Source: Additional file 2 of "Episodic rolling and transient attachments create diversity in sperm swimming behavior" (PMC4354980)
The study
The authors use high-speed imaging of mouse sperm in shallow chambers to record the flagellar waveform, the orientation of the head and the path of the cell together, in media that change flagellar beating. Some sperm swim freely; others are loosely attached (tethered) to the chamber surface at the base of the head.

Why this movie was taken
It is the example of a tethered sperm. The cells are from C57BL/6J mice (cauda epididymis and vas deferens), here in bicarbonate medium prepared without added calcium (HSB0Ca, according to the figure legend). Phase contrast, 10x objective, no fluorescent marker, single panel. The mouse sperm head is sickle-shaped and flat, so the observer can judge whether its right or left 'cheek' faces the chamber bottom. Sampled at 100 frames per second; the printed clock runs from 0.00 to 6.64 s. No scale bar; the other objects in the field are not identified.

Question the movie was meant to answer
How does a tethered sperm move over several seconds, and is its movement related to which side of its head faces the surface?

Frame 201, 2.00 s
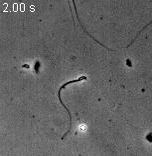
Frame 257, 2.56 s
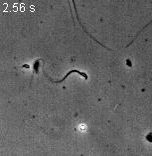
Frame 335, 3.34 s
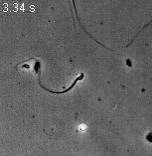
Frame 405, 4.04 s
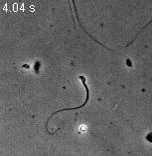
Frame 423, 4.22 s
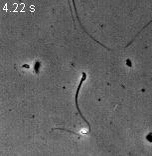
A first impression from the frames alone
The distal beat may be flatter with one cheek down than with the other. With the second cheek down (for example 3.04, 3.60, 3.80, 3.98, 4.04 and 4.16 s) the tail can be followed as a smooth line close to its tip. With the first cheek down it often fades or ends in a short dark segment (0.18, 1.88, 2.00, 6.34, 6.44 and 6.58 s), which suggests steep inclination. The split is not clean: 1.52, 1.70 and 2.28 s look continuous. Inference: if the beat has a fixed handed out-of-plane component, rolling would send it toward the surface on one cheek and away on the other. That could link cheek, planarity and turn per beat.

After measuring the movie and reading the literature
Tethered sperm's tail fades with one side down
In one tethered mouse sperm the outer tail is fainter with the left side of the head down than with the right side down, and it changes with each of the two rolls filmed, but the only other testable tethered sperm shows the opposite order, so which side is down does not by itself predict how visible the tail is.

Two tests needed for this claim could not be run: measuring tail height through a roll, and knowing which chamber wall holds the head. The one repeat available came out against it.

What is seen is solid but narrow: one cell, two spin reversals. The tethered sperm spins clockwise, counterclockwise from about 2.75 s, and clockwise again from 5.45 s; by the paper's rule that is left, right, left cheek down. I traced the tail from the head and asked how far it stayed at high contrast. The median was 58 pixels, then 89 in the first part of the right-cheek period, then 63 after the cell turned back. This survives matching the field sector, beat phase and tail speed, and dropping frames ending on debris. A static tail nearby changed about 4 percent, although its smoothed contrast does correlate somewhat with traceable length over the film.

"Flatter" does not follow. At a lower threshold almost the whole tail is visible on both cheeks, 98 against 103 pixels. Foreshortened frames are commoner in the clockwise periods but just as common late in the counterclockwise one. Dark end-on dots occur on both cheeks. The suggested link to turning is also weakened: turn per beat is 19-20 degrees clockwise and 11 counterclockwise, but when traceable length falls from 89 to 73 pixels within the counterclockwise period, turn per beat stays at 11 to 12. During that fall the head turns edge-on and bright.

The second tethered cell, in Additional file 3, shows the reverse order: 77 pixels per beat with right cheek down and 98 with left, seven beats each. This repeat is imperfect. An immotile sperm region was also about 11 percent sharper during the later left-cheek period, the medium differs, and I assigned the cheeks from hook direction and spin. An earlier left-cheek stretch, without that sharpening, gave 87 pixels but has only two beats. So 0 of 1 other cells supports a cheek rule.

My reading is that the tail or the whole beat plane tilts differently after each roll, according to how the head sits on its attachment. That faintness means height, and the tilt itself, are inferences.

The source paper links cheek to spin direction and calls its waveforms projections of three-dimensional ones, but the parts I examined never compare tail height or visibility between cheeks. Holography has since measured about 14 micrometre out-of-plane waves in free and tethered mouse sperm, one-sided in a tethered cell, and notes that loss of focus was used earlier to estimate such motion. What remains new is small: a within-cell comparison across two rolls, with a contrary second cell.

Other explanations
1. Fixed handed out-of-plane beat, pressed flat by the wall on one cheek (first reader): about 15%. For: change at 2 of 2 rolls in this cell; turn per beat 19-20 v 11 deg. Against: 0 of 1 repeats, order reversed; end-on dots on both cheeks; traceable length falls 89 to 73 px in CCW while turn per beat stays 10.9 to 11.6 deg, which breaks the proposed planarity-turn link. Could survive if the cells hang from opposite walls or calcium matters.
2. Same beat shape, different mean height above one focal plane: cannot be separated from the best explanation, and makes 'flatter' too strong.
3. Focus drift: about 5%; static tail changes 4% and the effect reverses twice, but see the rho 0.55 above.
4. Motion blur: under 3%.
5. Overlap with debris or bright body: under 3% for the whole effect, though it affects listed frames such as 1.88 and 6.34 s.
6. In-plane waveform difference: about 10%; frequency similar, but CW2 swing is larger and curvature was not fully compared.

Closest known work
Nearest: PMC6023239 (opened in passages; Muschol 2018). Holography of mouse sperm: Z waves in free and tethered tails, Z envelope about 14 um; a tethered cell's tail goes one way from its attachment, presumed upper wall; a non-rolling LCh cell had small Z excursions of its path. It also notes that loss of focus was used earlier to estimate out-of-plane excursion. Same: large, wall-biased out-of-plane motion in a tethered cell. Left as new: the before-and-after-roll comparison within one tethered cell (2 rolls, 1 cell), and its opposite order in a second cell.
PMC9502204 (passages): flagellar Z excursion about 19 um and rolling chirality by cheek; no tethered cheek comparison in passages read.
PMC8249298 (passages): human sperm torsion waves; not tethered mouse.
PMC8159377 (passages): tethered mouse sperm treated as planar, images reflected to a common hook direction, which would mask a cheek effect.
PMC13288012 (passages): mouse sperm called quasi-planar.
PMC5680276 (abstract only): tethered human sperm rotate through a second harmonic.

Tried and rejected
End-on dots as steepness: no cheek difference. Line width as defocus: too coarse, 2.0-2.25 v 2.0 px. Side of beat v fading: only CW1 at 50-60 px. Head brightness as roll predictor: weak. Right-hand static tail as focus control: it moves. Fig 5 cheek times on movie 3: no step and no fit with hook or spin. Absolute threshold in movie 3 replaced by a locally corrected, per-beat and sector-matched test; order unchanged except one sector at ridge >4. Only every second frame of the main movie was decoded (50 per s).

